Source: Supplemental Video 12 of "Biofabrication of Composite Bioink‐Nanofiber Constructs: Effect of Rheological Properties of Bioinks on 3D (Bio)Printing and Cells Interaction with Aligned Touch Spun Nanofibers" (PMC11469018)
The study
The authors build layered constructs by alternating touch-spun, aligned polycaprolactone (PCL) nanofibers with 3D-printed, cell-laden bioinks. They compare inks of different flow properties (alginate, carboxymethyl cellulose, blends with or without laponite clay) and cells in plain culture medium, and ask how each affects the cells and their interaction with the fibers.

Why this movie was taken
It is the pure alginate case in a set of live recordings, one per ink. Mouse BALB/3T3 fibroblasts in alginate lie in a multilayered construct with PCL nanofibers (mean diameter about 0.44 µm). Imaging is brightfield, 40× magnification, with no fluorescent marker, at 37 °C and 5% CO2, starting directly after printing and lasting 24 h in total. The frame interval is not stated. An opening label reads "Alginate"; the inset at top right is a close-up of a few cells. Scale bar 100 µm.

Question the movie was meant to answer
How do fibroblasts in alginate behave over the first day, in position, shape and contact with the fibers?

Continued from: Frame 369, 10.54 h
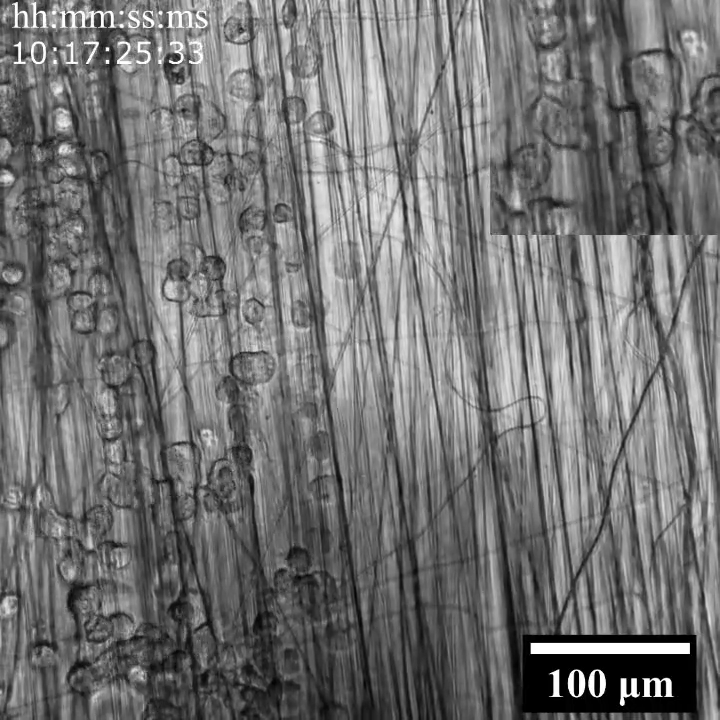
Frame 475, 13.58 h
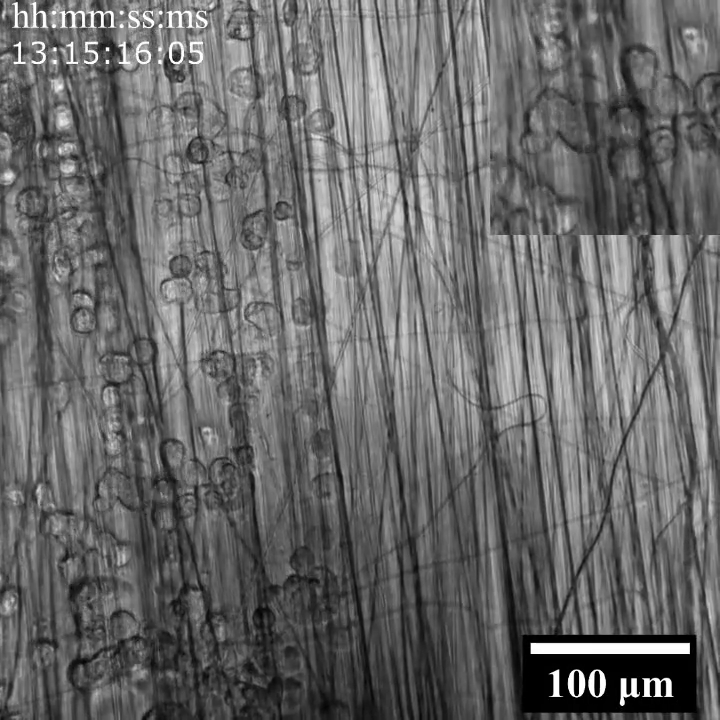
The fibroblasts are probably shifting and reshaping locally inside the gel, still without spreading. The slack loop and bare fibers keep their place and sharpness over these three hours, so neither stage drift nor a field-wide focal change explains what happens among the cells, though single cells moving in depth still could.

The clearest event is in the heart-shaped group. Its bean-shaped pair remains compact until near 13 h by the movie's clock, then one side bulges out by about 20 µm in roughly 10 minutes, making a blunt body some 40 µm long across the fibers. Within minutes this rounds up into a separate cell beside the rest. That argues against lasting fusion and fits a cell squeezing out by cortical contraction, a bleb-like movement that needs little adhesion. A hidden neighbour coming into view is less likely; no cleavage furrow is visible, so division is only a guess.

In the inset group, the blunt-ended body gives way to separate round cells, so packed or stacked cells explain it better than elongation. Nearer the ink's edge, a round cell and the smaller outline below it give way by about 11 h to one larger, blunt body, roughly 25 µm long, which persists. Alginate slowly losing its calcium crosslinks, known from other work, might loosen these pockets.

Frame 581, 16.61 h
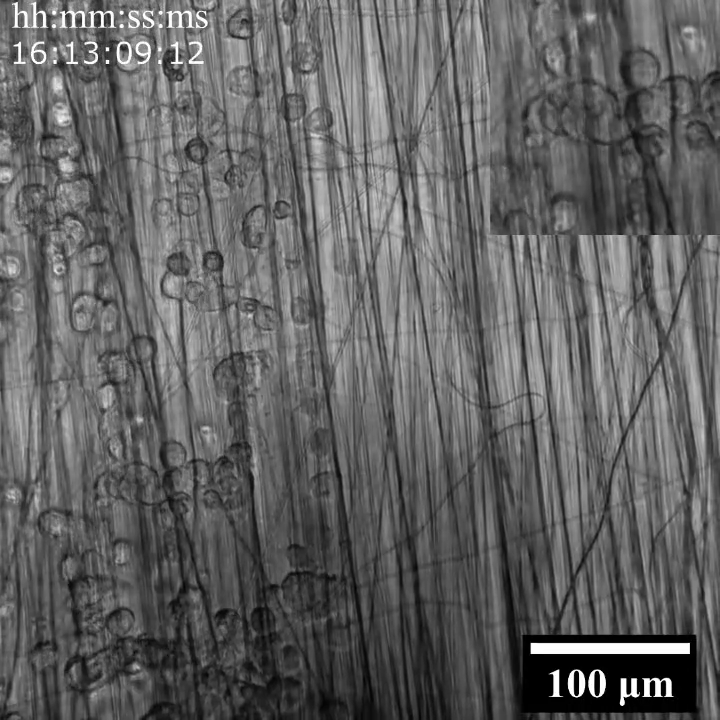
The fibroblasts are still not spreading, but they are probably actively changing shape and contacts within the gel. Over about three hours on the movie's clock, the bare fibers and slack loop keep their place and sharpness while groups in the ink rearrange, so neither stage drift nor a field-wide focal change explains this, though local depth changes could.

In the clump above the heart-shaped group, a blunt body about 40 µm long forms by about 15 h, then gives way to a small, dark round cell above paler outlines. This reversal fits neighbours pressing together and separating, perhaps by cortical actomyosin contraction, better than stable attachment along a fiber.

Closer to the ink's edge, a bulging outline about 20 µm across contracts within minutes, near 14.9 h, to a compact, darker cell of roughly 16 µm, swells again with two lobes, and by about 15.2 h has become two adjacent outlines that persist. Rounding before splitting makes this a candidate division. However, the rounded phase lasts under 10 minutes, shorter than usual for mitosis, the two products are unequal (about 12 and 17 µm) and no furrow is resolved. A contracting, bleb-like lobe beside a hidden neighbour could look the same.

A stacked pair deeper in the ink acquires one continuous oval contour, and the inset group becomes a scalloped row. Both suggest cell–cell contact, but not proven fusion.

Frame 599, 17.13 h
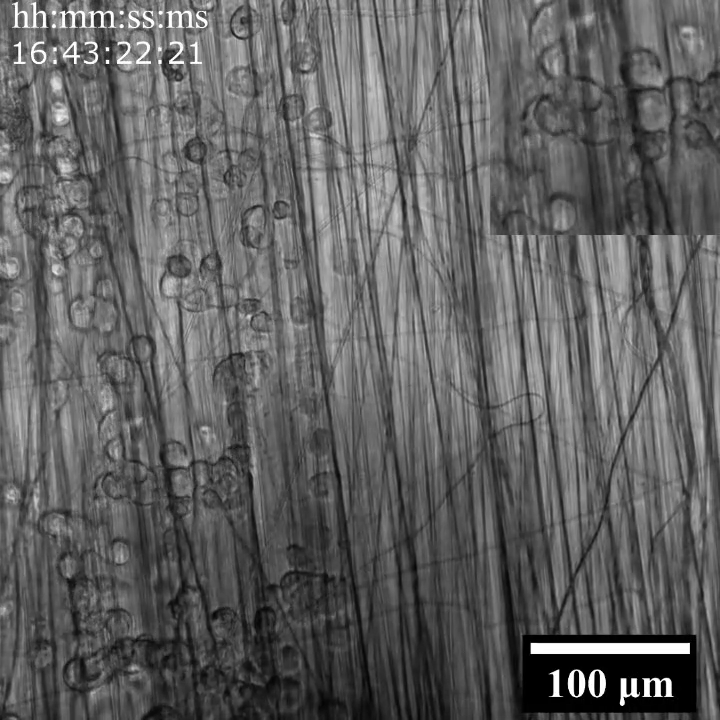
The fibroblasts in the crowded groups keep shifting against one another without spreading over these 30 minutes of the movie's clock. In the inset group, the broad oval outline breaks up, mostly in the last third of the interval, into smaller lobes beside a distinct round cell, while the neighbouring cell becomes brighter and squarer. The squarish cluster deeper in the ink likewise resolves into round outlines, and a joined pair nearer the edge now shows a small dark body and a rounder cell, separated by only a few micrometres.

Bare fibers and the slack loop stay in place and similarly sharp, so stage drift is excluded, but cells sliding slightly in depth would look the same as contacts loosening. Either way, the large contours are probably changing arrangements of individual cells, which weakens fusion or stable compaction. Cortical tension could drive such shuffling within a gel pocket. No cell tapers along a fiber or reaches the bare fibers, so weak grip in alginate remains the best explanation.

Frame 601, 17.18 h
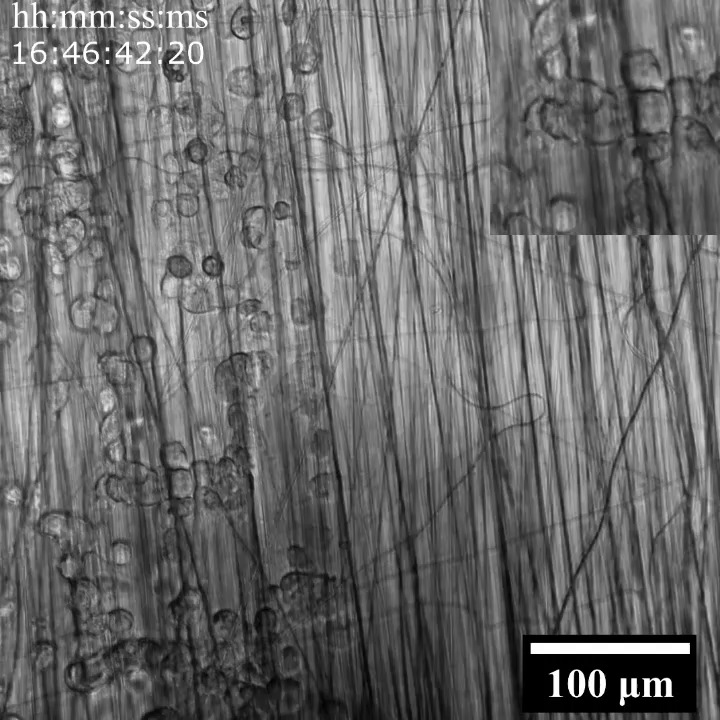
The fibroblasts remain rounded and caged over these 3 min 20 s of the movie's clock, while cells in the crowded groups still change outline slightly. Cells, bare fibers and the slack loop keep their places to within about 1–2 µm. The field brightens a little, which gives the fibers more contrast, but their pattern and the edge cells are otherwise unchanged, so a field-wide change of focus does not explain the altered outlines.

In the inset group, the recently distinct round cell opens into nested arcs, while the bright squarish cell and the one above it gain straighter borders. The flattened face between those two fits close packing, although contact and overlap look alike here. Deeper in the ink, the squarish cluster loses some of its separate outlines again.

Changes this small and local fit cortical tension remodelling contacts within minutes, or cells shifting a little in depth, and brightfield cannot choose between them. No cell tapers along a fiber or reaches the bare fibers, so weak integrin grip remains the leading explanation.

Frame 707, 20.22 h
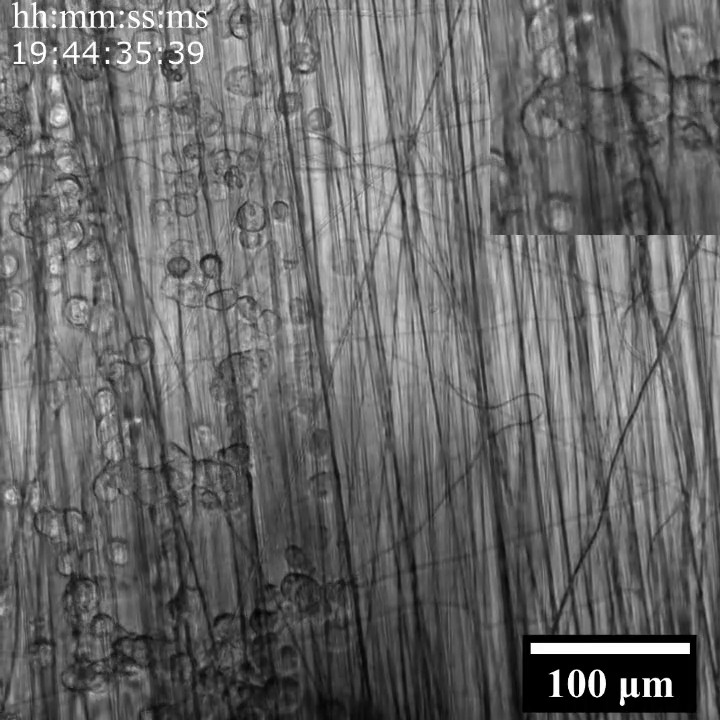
The fibroblasts are still shuffling within their gel pockets without spreading, nearly 20 h in by the movie's clock. Near the ink's edge, the 25 µm body that had persisted since about 11 h resolves, by about 18 h, into a round cell with a smaller one below, much as before it formed. This reversal favours two neighbours that pressed together or overlapped, and argues against fusion or elongation along a fiber.

In the last hour the inset group's stacked squarish cells give way to a broader, angular outline, its pointed top suggesting cells under tension or packed against one another. Between the clump and the heart-shaped group, a lens-shaped outline about 20 µm long lies across the fibers, so contact guidance does not explain it. Cortical actomyosin could drive such shape changes without grip on alginate.

Bare fibers and the slack loop stay within about 1–3 µm and keep their sharpness, excluding large stage drift or a field-wide focal change, though cells shifting in depth could still mimic rearrangement. The bare fibers remain uncolonised.

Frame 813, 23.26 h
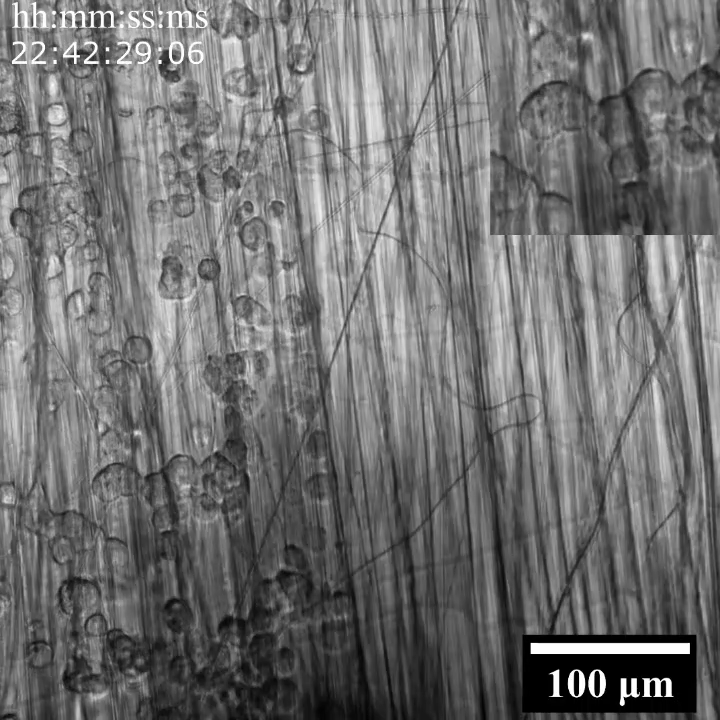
The fibroblasts remain rounded and unspread at 22.7 h by the movie's clock, apparently packed into groups instead of gripping fibers. In the inset group, the angular, pointed outline gives way to rounded domes, which weakens the earlier suggestion of cells under tension. A short file of blocky cells sharpens along a fiber bundle by about 21.2 h and persists. Its blunt ends suggest confinement beside the bundle more than adhesive contact guidance.

Below the clump, the lens-shaped outline is replaced by a blunt, rounded body, while one dark round cell in the clump gives way to a larger, lobed body nearly 30 µm long within the last hour. The heart-shaped group becomes darker and more ragged from about 21 h, which could mean piled-up, blebbing or dying cells. Near the ink's edge, the smaller cell now appears above its larger neighbour, not below. Cortical contraction and cell–cell adhesion could drive such changes, but a focal shift around 21 h, when different crossing fibers sharpened, could mimic them. The bare fibers remain uncolonised, so weak integrin grip in alginate still fits best.

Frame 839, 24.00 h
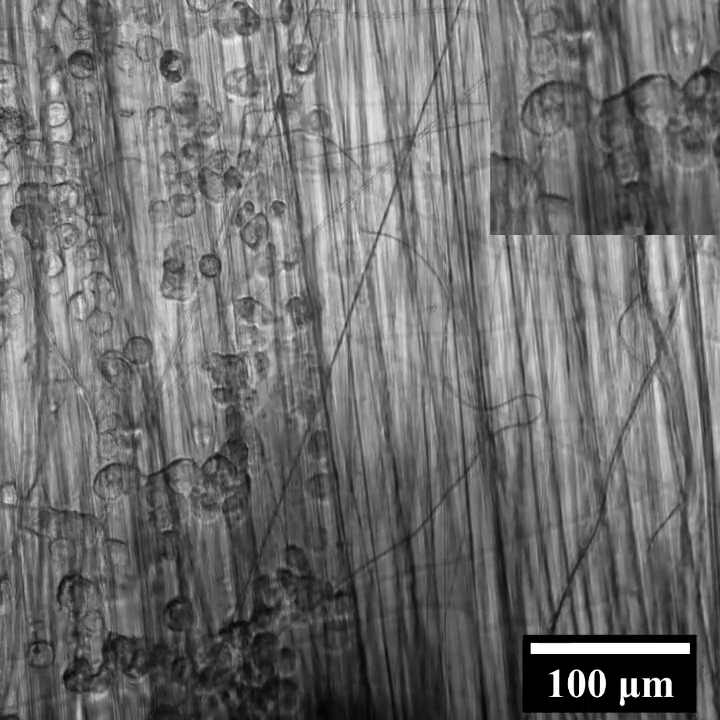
The fibroblasts end the recording as mostly rounded cells caged in groups, with none visibly spread or tapered along a fiber and the bare fibers still uncolonised. In the study's plain-medium and carboxymethyl cellulose recordings, by contrast, some fibroblasts became spindle-shaped along the fibers within hours. The fibers can therefore support attachment, and slow recovery is an unlikely main cause here. Alginate that offers weak integrin grip and keeps cells from using the fibers fits best, although damage to these cells remains possible without a viability marker.

Contacts between cells still seem to change. In the inset group, a slanted contour bridges the blocky cell and the neighbouring dome during the interval and persists, as cadherin adhesion and cortical tension could produce. The round outline below them comes and goes, so it may be moving in depth. Deeper in the ink, rounded domes give way to a straighter-sided outline about 50 µm long, probably several cells. It lies across the fibers, arguing against contact guidance. Near the ink's edge, a round cell becomes diamond-shaped.

Bare fibers and the slack loop keep their place and sharpness, so a field-wide focal change is unlikely, but single cells shifting in depth could still mimic these rearrangements.

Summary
Fibroblasts need integrin grip to build the actomyosin tension that spreads them. Alginate has no integrin ligands, and fibroblasts on plain alginate stay round and poorly attached in other work [PMC4182442], so the PCL nanofibers, once coated with serum protein, were the likelier foothold. The cells began round, single or clustered, on one side of the field. By about 3 h on the movie's clock none had flattened, although in the study's plain-medium recording many on aligned fibers were spindle-shaped by then. Until then, cells and fibers moved as one body, by a net 28 µm or so along the fibers, probably as the construct or stage settled; afterwards fibers moved little. From about 10 h, outlines within crowded groups joined, separated and changed shape. Near 13 h one side of the heart-shaped group bulged out by about 20 µm in roughly 10 minutes and rounded up as a separate cell. One body about 25 µm long formed near the ink's edge by about 11 h and resolved into two cells again by about 18 h. Between about 10 and 20 h the bare fibers kept their place and sharpness, so a field-wide focal change does not explain these events. They suggest neighbours pressing together and shifting in gel pockets, probably through cortical tension and cadherins, though single cells moving in depth could mimic some. At the end most cells were still rounded, and the neighbouring fibers remained uncolonised.

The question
The movie answers this partly. Position is the clearest: fibroblasts stayed within the cell-laden zone, mostly beside their original neighbours, and none reached the bare fibers (compare 0.00, 7.05 and 24.00 h). Shape is fairly clear: cells stayed mostly round, and blunt or angular outlines came and went without sustained spreading along fibers (3.15, 16.61 and 24.00 h). Contact is unresolved, because cells and fibers overlap in projection and brightfield cannot show adhesion or fine protrusions. The plain-medium and carboxymethyl cellulose recordings, where some cells became spindle-shaped along fibers, indicate that the fibers can support spreading and point to the alginate. Weak integrin grip in a confining gel fits best, but without a viability marker, damage to these cells cannot be excluded.

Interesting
1. Clusters may be compacting. Separate round cells near the ink's lower edge at 7.05 h share a scalloped contour at 16.61 h and form a crowded mass at 24.00 h. Cells lacking matrix grip may favour one another. Confidence is low to moderate, since overlap could look alike. Confocal stacks with a membrane dye, with and without cadherin blocking or a myosin inhibitor, would test this.

2. A caged fibroblast may have divided. Near 14.9 h on the movie's clock one outline about 20 µm across contracted to a compact cell, and by 15.2 h two smaller outlines lay there. Division without spreading would be notable in normally anchorage-dependent cells. Confidence is low, because rounding lasted under 10 minutes, the products were unequal and no furrow was resolved; a contracting, bleb-like lobe beside a hidden neighbour is the main alternative. A histone reporter or EdU labelling would decide.

3. Alginate may keep cells from fibers they could use. Bare fibers stayed empty for a day here, yet fibroblasts in plain medium took spindle shapes along aligned fibers within about 3 h, and some in carboxymethyl cellulose by about 11 h. Confidence is high for the absence, moderate that the gel is the cause; whether it traps the cells or coats the fibers is unknown. RGD-modified or degradable alginate, and alginate-coated fibers in plain medium, would separate these.

